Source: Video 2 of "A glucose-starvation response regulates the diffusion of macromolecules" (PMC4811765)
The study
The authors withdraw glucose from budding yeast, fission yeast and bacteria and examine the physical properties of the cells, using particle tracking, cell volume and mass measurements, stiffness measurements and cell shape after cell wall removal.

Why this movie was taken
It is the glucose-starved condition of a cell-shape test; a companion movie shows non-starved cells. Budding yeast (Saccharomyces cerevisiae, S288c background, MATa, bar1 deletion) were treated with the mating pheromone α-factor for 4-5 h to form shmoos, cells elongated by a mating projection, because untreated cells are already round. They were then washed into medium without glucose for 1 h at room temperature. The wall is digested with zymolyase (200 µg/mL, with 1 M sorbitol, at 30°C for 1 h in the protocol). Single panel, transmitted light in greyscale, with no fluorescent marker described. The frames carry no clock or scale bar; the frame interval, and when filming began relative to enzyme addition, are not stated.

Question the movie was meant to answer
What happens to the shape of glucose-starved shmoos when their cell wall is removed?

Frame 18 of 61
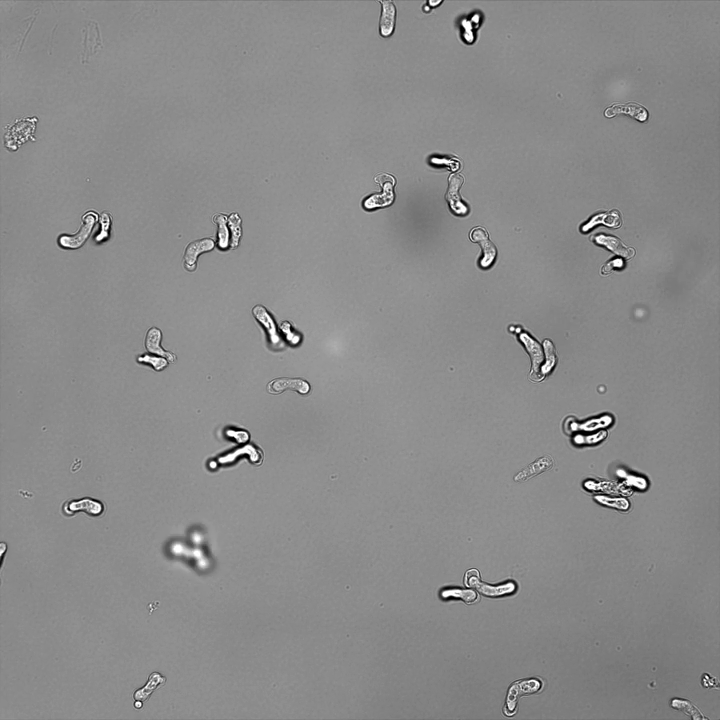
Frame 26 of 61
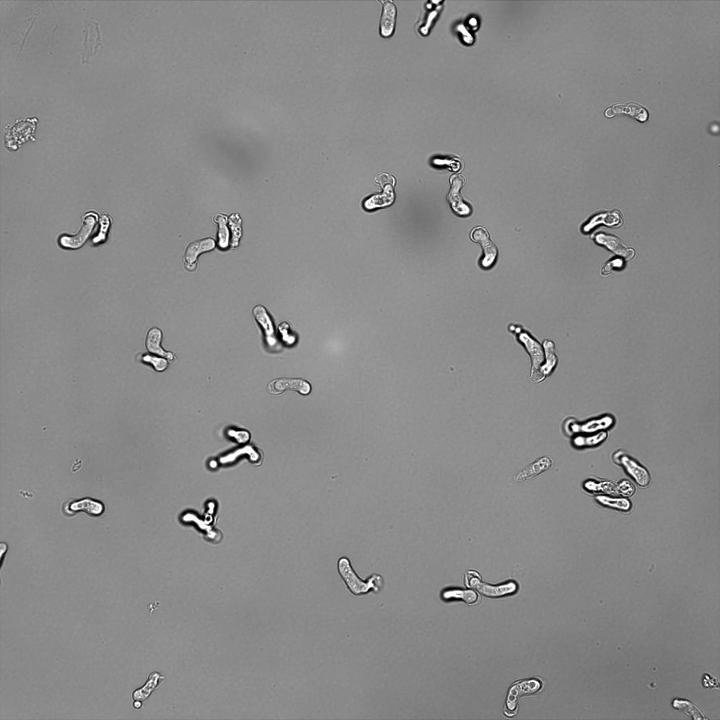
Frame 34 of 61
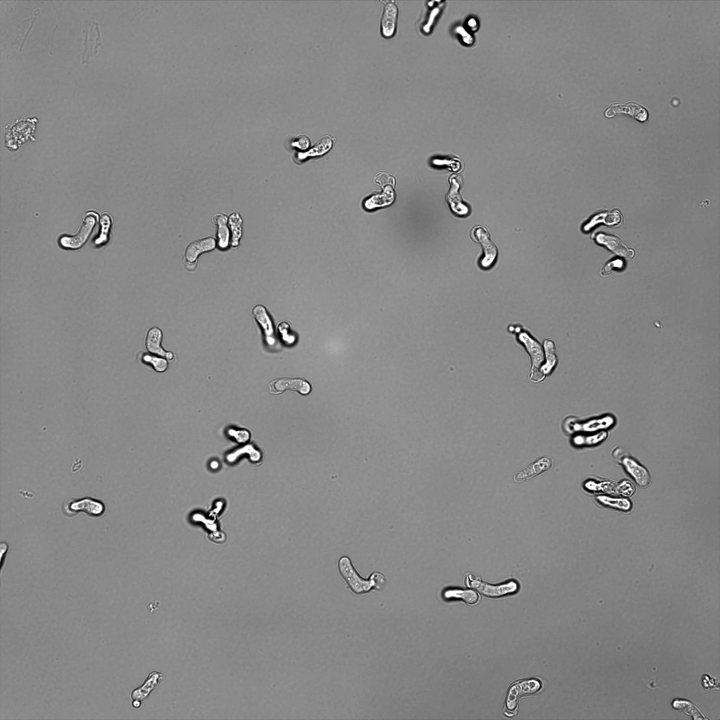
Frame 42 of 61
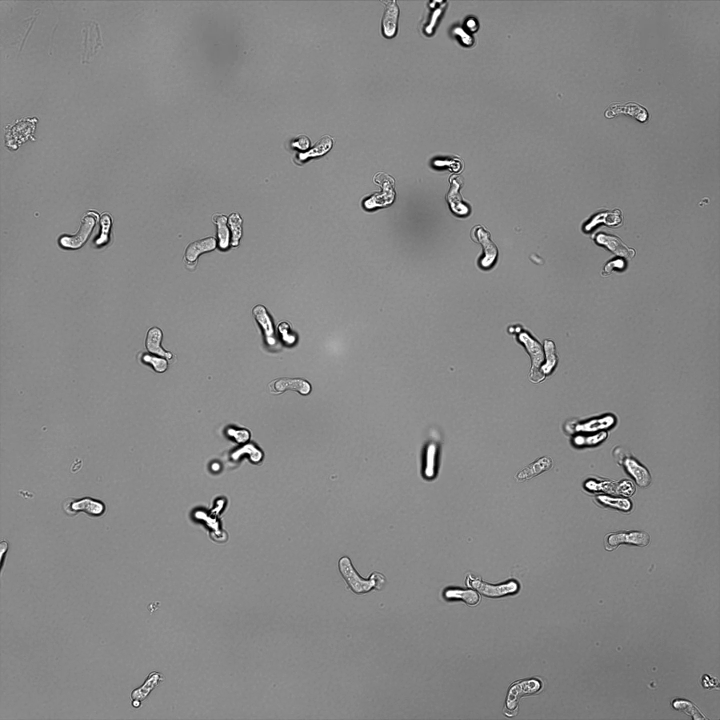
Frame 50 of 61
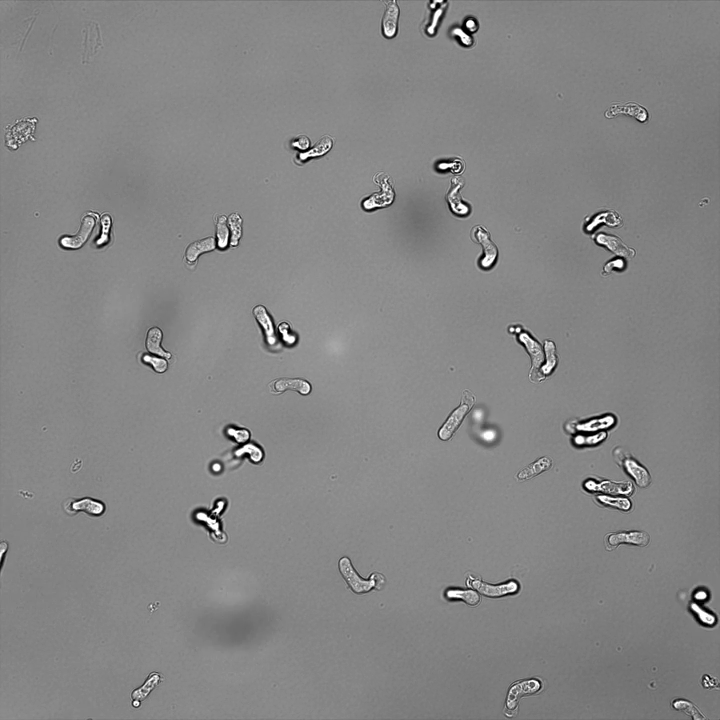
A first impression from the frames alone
Rounded protoplast lobes collapse abruptly into crooked tips inside a persisting round envelope. Seen: in both cells the end lobe separates slowly from the outer envelope over many frames. It then narrows to an irregular, crooked tip within about one or two recorded steps, while the rounded envelope remains. The two cells are neighbours and fail within a few frames of each other. Inference: the crooked tip is opposite to what membrane tension on a fluid would form, and the wall cannot be moulding it because the wall outline stays round. This looks like buckling of a stiff cortex or gel, or sudden local leakage after a threshold. It may be stronger evidence against a fluid interior than the long bodies, whose flank wall may persist.

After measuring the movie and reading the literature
Starved yeast tips suddenly fold during wall digestion
While enzymes digested the walls of glucose-starved yeast, the retracted ends of two neighbouring cells folded into crooked tips within one or two movie frames, but ends also fold suddenly in unstarved cells, so the folding does not by itself show that the starved cell interior is solid.

What could not be tested comes first. The movie has no membrane marker, wall stain, dye, focus stack or sorbitol series, so the folding layer and the cause are inferred.

The first reader noticed two neighbouring starved shmoos whose rounded ends drew back slowly from an envelope and then suddenly became crooked. Both named cells do this. After registration, the tip changes three to four times more than usual at frames 31-32 in one and about three times at 33 in the other; a second detector picks the same frames and nothing in debris. Tip self-similarity falls to 0.51 and 0.63. The envelope stays but fades. The folding continues: cell B has equal or larger steps at 45 and 51-52, and A later forks. Twelve other regions are steady, so it is not a focus jump. A small tilt is possible, since B's mid-body dips just below its normal range.

The interpretation is weaker. Three of 14 boxed starved regions fold. In one, c10, a layer outside the protoplast folds while the lobe inside remains round, so there a shell folds rather than the interior. In the non-starved control, two of 10 boxed regions also show sudden end-folding, as contents leave into a vesicle. Starvation is therefore not required for end-folding in general. A difference remains: the control folds show no round ring outside them. None of nine regions folded in the glucose-return movie.

I favour buckling of a weakened surface layer as the protoplast shrinks or withdraws in 1 M sorbitol, at about even odds. A stiff cortex remains possible for A and B. Contents moving to the far end is also open, because that end brightens at the event. Gross leakage is less likely: tip contrast rises slightly, whereas an emptying control cell loses over a quarter, although folding itself alters contrast.

Wall-like shells remain in some cells of the starved, control and glucose-return movies. An elongated body here need not be held by cytoplasm alone. Independent work on fission yeast, where starved or energy-depleted cells left their sheaths as rods, still supports solidification.

The source paper reports only that starved shmoos stay long; Fig. 6C shows loose envelope ends without comment. What is left as new is the stepwise fold inside an envelope, in two cells. I rate it a new case of plasmolysis-like retraction with buckling.

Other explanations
1. Buckling of a starvation-stiffened cortex or gelled cytoplasm (first reader), about 22%. For: starved; A and B fold inside a ring that stays round, a form not seen in 10 control regions. Against: sudden end-folding also occurs in 2 of 10 non-starved regions; in c10 the protoplast end is round. Two cells only.

2. Contents shifted or lost to the far, out-of-focus end, about 15%. For: far-half contrast rises at the event in both cells (A 51.6 to about 56.5, B 46.4 to about 53) while 12 other regions stay at 0.98-1.01; dark-halo area rises about 5-7%; control folds accompany extrusion. Against: no vesicle seen. Denser cytoplasm or tilt would look alike. Compatible with the best explanation.

3. Lysis or local leakage, about 8%. For: sudden; B's tip contrast later falls to 34.6. Against: tip contrast rises at the event (A 35.5 to 38.9; B 41.2 to 42.9), while an emptying control cell falls from 37.4 to 26.9. Folding itself changes contrast, so this is a weak test; a small leak is not excluded.

4. Rotation or tilt, about 5%. For: B's mid-body falls slightly below its normal range (0.887; lowest 0.905) and c10's too (0.927; lowest 0.953), and far-end contrast changes. Against: A's mid-body stays in range, rings stay put, and the tip changes far more than the middle. A global focus jump is excluded by the other regions.

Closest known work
Nearest: PMC4850707 (opened). Energy-depleted or acidified fission yeast separate from a wall sheath and keep their rod shape. Same: a non-round protoplast parts from a persisting sheath. Differs: other species and treatment; no sudden folding of an end in the passages read.

PMC6857596 (opened): starved fission yeast slip out of wall shells as solid cylinders, even at 0.5 M sorbitol; growing cells squeeze out and round up. Differs: intact cylinders, no end-folding in the passages read.

PMC10274794 (opened): yeast protoplasts act as osmometers, so water loss at high sorbitol is expected; no folding in the passages read.

PMC4844282 (abstract only): plant plasmolysis.

Left as new: only the stepwise (1-2 frame) folding of a retracted shmoo end inside a remaining envelope, in 2 cells. Ten searches of open papers found no report; weak evidence of absence.

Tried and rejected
- First zoom boxes missed cell B and most of A; redone.
- Drift of about 7-10 px, mostly early: cells registered; peaks at frames 2-3 and 25-27 not used.
- Global focus step at 31-33: rejected (12 regions steady).
- Repeated frames: none; whole-frame differences never reach zero.
- A and B folding 2 frames apart as a shared trigger: not supported; other steps fall at 16, 26-27, 45 and 51-52, and two cells are too few.
- Other main-movie detector hits (c4, c5, c6, c7, c8) not counted: on viewing c4, c5 and c8 c4 is ambiguous, with changes at 46 and 51, and c5 and c8 show no clear fold; c6 and c7 were not verified as folds.
- Control cell a put through the self-similarity test: end falls to 0.38 (typical 0.99, lowest 0.65), but its mid-body also falls to 0.725 (lowest 0.729), because it is emptying.
- Search for released material around A and B was uninformative: neighbours fall in the box.

